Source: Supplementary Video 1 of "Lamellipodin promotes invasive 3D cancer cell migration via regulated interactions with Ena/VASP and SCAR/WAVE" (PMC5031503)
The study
The authors test what Lpd, a protein that binds the actin regulators Ena/VASP and Scar/WAVE, does in breast cancer cell migration, invasion and metastasis, using cultured cells, zebrafish embryos and mice.

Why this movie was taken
It belongs to the intravital imaging of tumours grown in the mammary fat pad of immunodeficient mice from human MDA-MB-231-LM2 breast cancer cells carrying either a control shRNA or an shRNA against Lpd. The file is a single unlabelled panel; it is probably the control-shRNA tumour, but the caption does not say. Cyan is ZsGreen, marking the tumour cells; red is collagen fibres, seen by second harmonic generation. Imaging was by multiphoton microscopy, as 3D time-lapse of 30 min in 2-min cycles, which fits the 15 frames. No clock or scale bar is visible in the frames shown. The authors scored a cell as motile if its body visibly translocated, and a protrusion as at least 5 µm long but under half the cell length.

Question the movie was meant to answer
Do tumour cells in the living tumour move or extend protrusions during the recording, how many, and in what directions?

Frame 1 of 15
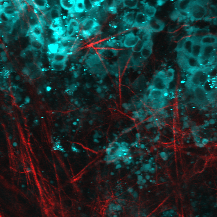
This mammary tumour is a living mixture of human breast cancer cells and the collagen matrix around them, and the question is whether those cells crawl or extend protrusions through it. In cells generally, Lamellipodin sits at the leading edge and engages Ena/VASP and Scar/WAVE, which elongate actin filaments and drive Arp2/3 branching, so the membrane is pushed forward. Knocking it down should test how much tumour cells rely on this in vivo; this tumour is probably the control.

At the start, most intact cells sit in dense nests, where ZsGreen fills the cytoplasm and leaves the nuclei dark, probably because the tetrameric protein is too large to enter them easily. These cells are rounded or polygonal and pressed together, with no obvious long protrusions. Fibrillar collagen, detected by second harmonic generation, threads between the nests and gathers into thick, roughly parallel bundles in the cell-poor stroma, possible tracks for migration. Small round ZsGreen bodies without visible nuclei lie scattered there, probably fragments of dying cells or shed blebs. The granular clusters, including two in the close-up, could be host macrophages holding engulfed ZsGreen or tumour cells cut at their edge. One time point cannot show which cells are motile.

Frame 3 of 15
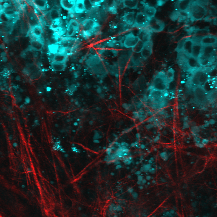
Over about 4 minutes, the tumour cells hold their positions. In the nests, the cell bodies and their dark nuclei keep the same neighbours, and no cell pushes a clear protrusion into the stroma. This argues against fast amoeboid crawling, which in other tumours covers several micrometres per minute, but slower, adhesion-dependent migration could still be too small to see. Close packing probably also restrains these cells.

The small round ZsGreen bodies mostly keep their size and place. Active blebs usually swell and retract within a minute or two, so this persistence favours stable fragments caught in the matrix. The two granular clusters in the stroma also stay put beside the same fibres, which does not settle whether they are macrophages.

Some collagen fibres fade or appear, and a pale ZsGreen patch nearby changes outline, but a slight depth shift could explain both, so neither shows matrix remodelling or protrusion.

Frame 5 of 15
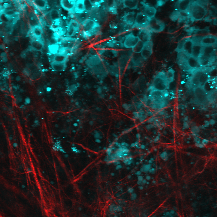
The tumour cells remain anchored in their nests about 8 minutes into the recording: their dark nuclei keep the same spacing, and no cell body translocates or sends a clear protrusion along the neighbouring collagen. Taking a nucleus as roughly 10 µm wide, a shift of even a quarter of its width should show, so any crawling over these last 4 minutes was probably slower than about 0.6 µm/min. Mesenchymal migration could still escape notice: elongated MDA-MB-231 cells in collagen gels have averaged 0.2 to 0.3 µm/min (PMC13345270).

The pale ZsGreen patch in the stroma changes shape without clearly shrinking. Its base narrows and its top rounds off while its area and brightness stay about the same, and the compact body beneath it shifts by about 1 µm. That could be a cell or soft fragment deforming, but nearby fibres also change in brightness, so a changing optical section could contribute. The two granular clusters stay beside the same fibres, giving no sign of migrating macrophages.

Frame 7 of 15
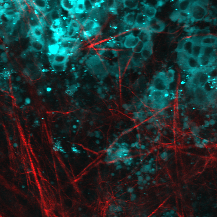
The tumour cells are still not migrating at about 12 minutes: the nuclei in each nest keep their arrangement, and no nucleated cell body translocates or sends a clear protrusion along the collagen. Continued stillness makes even moderately slow crawling less likely, although a gradual advance could yet add up.

The stroma between the nests is less static. The pale patch puts out a faint lobe on the side facing the granular clusters, first visible at about 10 minutes and reaching some 5 to 6 µm beyond the old edge if a nucleus is about 10 µm wide. The original part dims as the lobe brightens, which would fit a soft, dimly labelled cell pushing part of itself sideways, perhaps a macrophage that has eaten ZsGreen or a tumour cell cut at its edge. A second fragment entering the optical section could look the same, and no nucleus is visible.

Near the granular clusters, one small ZsGreen body shifts away from its smaller neighbour in two steps, by roughly 2 µm, while the clusters and fibres barely move. Without a visible nucleus or trailing process, it is probably a loose fragment carried by fluid or nudged by an unlabelled host cell.

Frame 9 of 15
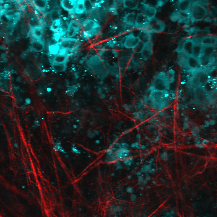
The tumour cells remain non-motile at about 16 minutes. The large nests and the small group beside the stromal collagen keep their outlines and the spacing of their nuclei, and no clear protrusion extends along the adjoining fibres. Neighbour contacts and confinement probably help hold them, although a slower collective advance could need hours to show.

The pale patch, by contrast, is relocating. Its original half fades strongly while the lobe facing the granular clusters brightens, so its centre moves by about 3 µm in 4 minutes on the 10 µm nucleus scale. Its contents appear to pass into the lobe, much as a rounded cell advances into a broad protrusion, but two fragments leaving and entering the section would also fit. The round body beneath it brightens sharply over the last 2 minutes, much too fast for new ZsGreen synthesis, so it has probably rounded up or moved into the section.

A thin collagen fibre beside the small group dims and a fibre junction shifts slightly. Proteases can cut collagen, but fibres elsewhere brighten or fade gradually too, so a slow tissue movement through the optical section is the simpler explanation. The fragment that drifted earlier has nearly stopped, and both granular clusters hold their places.

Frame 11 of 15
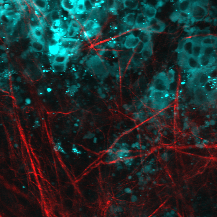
The tumour cells in the nests stay put through about 20 minutes, with the same neighbours and nuclear spacing and no clear protrusion into the collagen. The activity is in the stroma, among the small ZsGreen bodies.

Beside the granular clusters, the pale patch gathers into one angular shape in the place its lobe had reached, about 4 µm further on, and its original site is almost empty. The recently brightened round body first broadens, then becomes narrow and elongated, and moves the same way by perhaps 3 µm, again assuming a 10 µm nucleus. The clusters and nearby fibres hardly move, so sideways tissue drift cannot explain this. Probably something deforms and carries these bodies, perhaps an unlabelled macrophage, or they belong to one thin cell only partly in the section. Neither shows a nucleus, so I would not count this as tumour-cell migration.

The small fragment that had drifted from its neighbour reverses and returns to about its starting distance within these 4 minutes. A back-and-forth path fits passive displacement better than directed crawling. Farther into the cell-poor stroma, a larger round body begins to shift, by about 1.5 µm, while the similar body beside it stays nearly still.

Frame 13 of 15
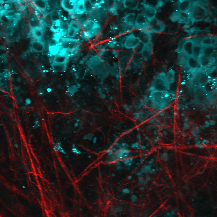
The intact tumour cells stay settled in their nests at about 24 minutes, with nuclei and neighbours unchanged and no clear protrusion along the collagen. For these cells, confinement and adhesion may outweigh any leading-edge actin activity, although thin or dim protrusions could be missed.

Movement again belongs to individual ZsGreen bodies. The pale patch and its narrow companion have nearly stopped beside the granular clusters, so whatever moved them acted for roughly 8 to 10 minutes and then paused. Crawling cells and carried debris can both stop and start, so the pause does not separate them.

In the cell-poor stroma, the larger rounded body keeps moving in the same direction, by roughly 3 µm on the nucleus scale, and becomes oblong along its path before shortening again, while the similar body beside it stays still. The contrast argues against uniform tissue drift. With no visible nucleus or protrusion, it is probably a fragment being carried or deformed locally, perhaps by an unlabelled host cell, though a tumour cell's edge remains possible. Nearby collagen dims, which could be a small local depth change.

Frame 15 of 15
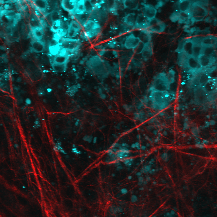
The intact tumour cells end the recording, at about 28 minutes, where they began: the nuclei that can be followed have shifted by no more than about 1.5 µm relative to the tissue, on the nucleus scale, and I would score no motile nucleated cell and no clear protrusion here. Elongated MDA-MB-231 cells crawling in collagen gels at 0.2 to 0.3 µm/min (PMC13345270) would have covered 6 to 8 µm, so even ordinary mesenchymal crawling should have shown. One still field does not show whether Lpd is present or needed.

The rounded ZsGreen body in the stroma keeps moving in the same direction, by another 2 µm or so, and becomes rounder while its neighbour stays fixed. This persistence, at roughly 0.5 µm/min, makes a brief nudge less likely and favours transport, perhaps inside an unlabelled host phagocyte. A tumour cell crawling only partly in the section remains possible.

The pale patch shifts slightly again, by about 1 µm, while its narrow companion stays put, so the two need not be parts of one rigid object. The small fragment near the granular clusters closes further on its neighbour until the two almost touch.

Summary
This tumour combines packed human breast cancer cells, a collagen scaffold and ZsGreen bodies, probably debris from dying cells. Migration generally requires actin polymerisation to push out the leading edge, with adhesion and contraction moving the body; the movie shows neither actin nor Lpd. From 0 to 28 min, the nucleated cells kept their neighbours in nests, and the nuclei that could be followed moved no more than about 1.5 µm relative to the tissue, taking nuclei as 10 µm wide. Contact and confinement probably helped hold them.

The moving bodies lay in the stroma. One small body left its neighbour between 8 and 12 min, paused, then returned from 16 min and almost touched it by the end. From about 10 min a pale patch put out a lobe, its signal passed into the lobe, and by 18 to 20 min its centre had moved roughly 7 µm; its companion followed at 16 to 20 min. From about 16 to 28 min a larger round body moved some 6 to 7 µm past a nearly stationary neighbour. Local transport, perhaps by unlabelled phagocytes, is a guess. Collagen gradually sharpened while some ZsGreen structures faded, which fits slow depth drift better than matrix deposition, though bleaching may add to the fading.

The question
The movie answers this partly. I count no clearly motile nucleated tumour cell and no clear protrusion of at least 5 µm from one, so no confirmed tumour-cell direction can be given. Elongated MDA-MB-231 cells in collagen gels crawl at 0.2 to 0.3 µm/min (PMC13345270), which would have shown. Two uncertain candidates remain. The pale patch is about the size of a small cell; its lobe reached 5 to 6 µm at 10 to 12 min, and its centre moved toward the granular clusters at roughly 0.9 µm/min (frames 6 to 10). The round body moved at roughly 0.5 µm/min (frames 9 to 15). Both went toward the side with the thick collagen bundles, and neither shows a nucleus. Missing scale, dim protrusions, depth drift and a short recording limit the count. One field of unknown shRNA cannot show what Lpd does.

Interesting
First, the pale patch and the round body move while neighbouring bodies and collagen stay nearly still. This could be debris carried in phagocytes, or crawling cells cut at their edge; for the patch, fragments changing depth could also mimic movement. I am confident of the round body's relative movement, less so of the patch's, and not of either cause. Labelled host macrophages, a nuclear marker in the tumour cells and full z-stacks would separate these.

Second, granular ZsGreen clusters stay in the stroma throughout, unlike the smooth cytoplasm of intact cells. They could be resident macrophages storing engulfed ZsGreen, or dying tumour cells with protein aggregates; confidence is low. Staining for F4/80, lysosomes and cleaved caspase-3 could tell, and macrophage depletion would test dependence.

Third, one dense nest contains several dark spaces in apparently continuous cytoplasm, stable in all frames. It could be a multinucleate cell, tightly packed cells with unresolved borders, or a cell with vacuoles or engulfed cells. Packing is most likely, with low confidence. Membrane and DNA labels in 3D would decide; mixing two tumour-cell colours would test fusion.

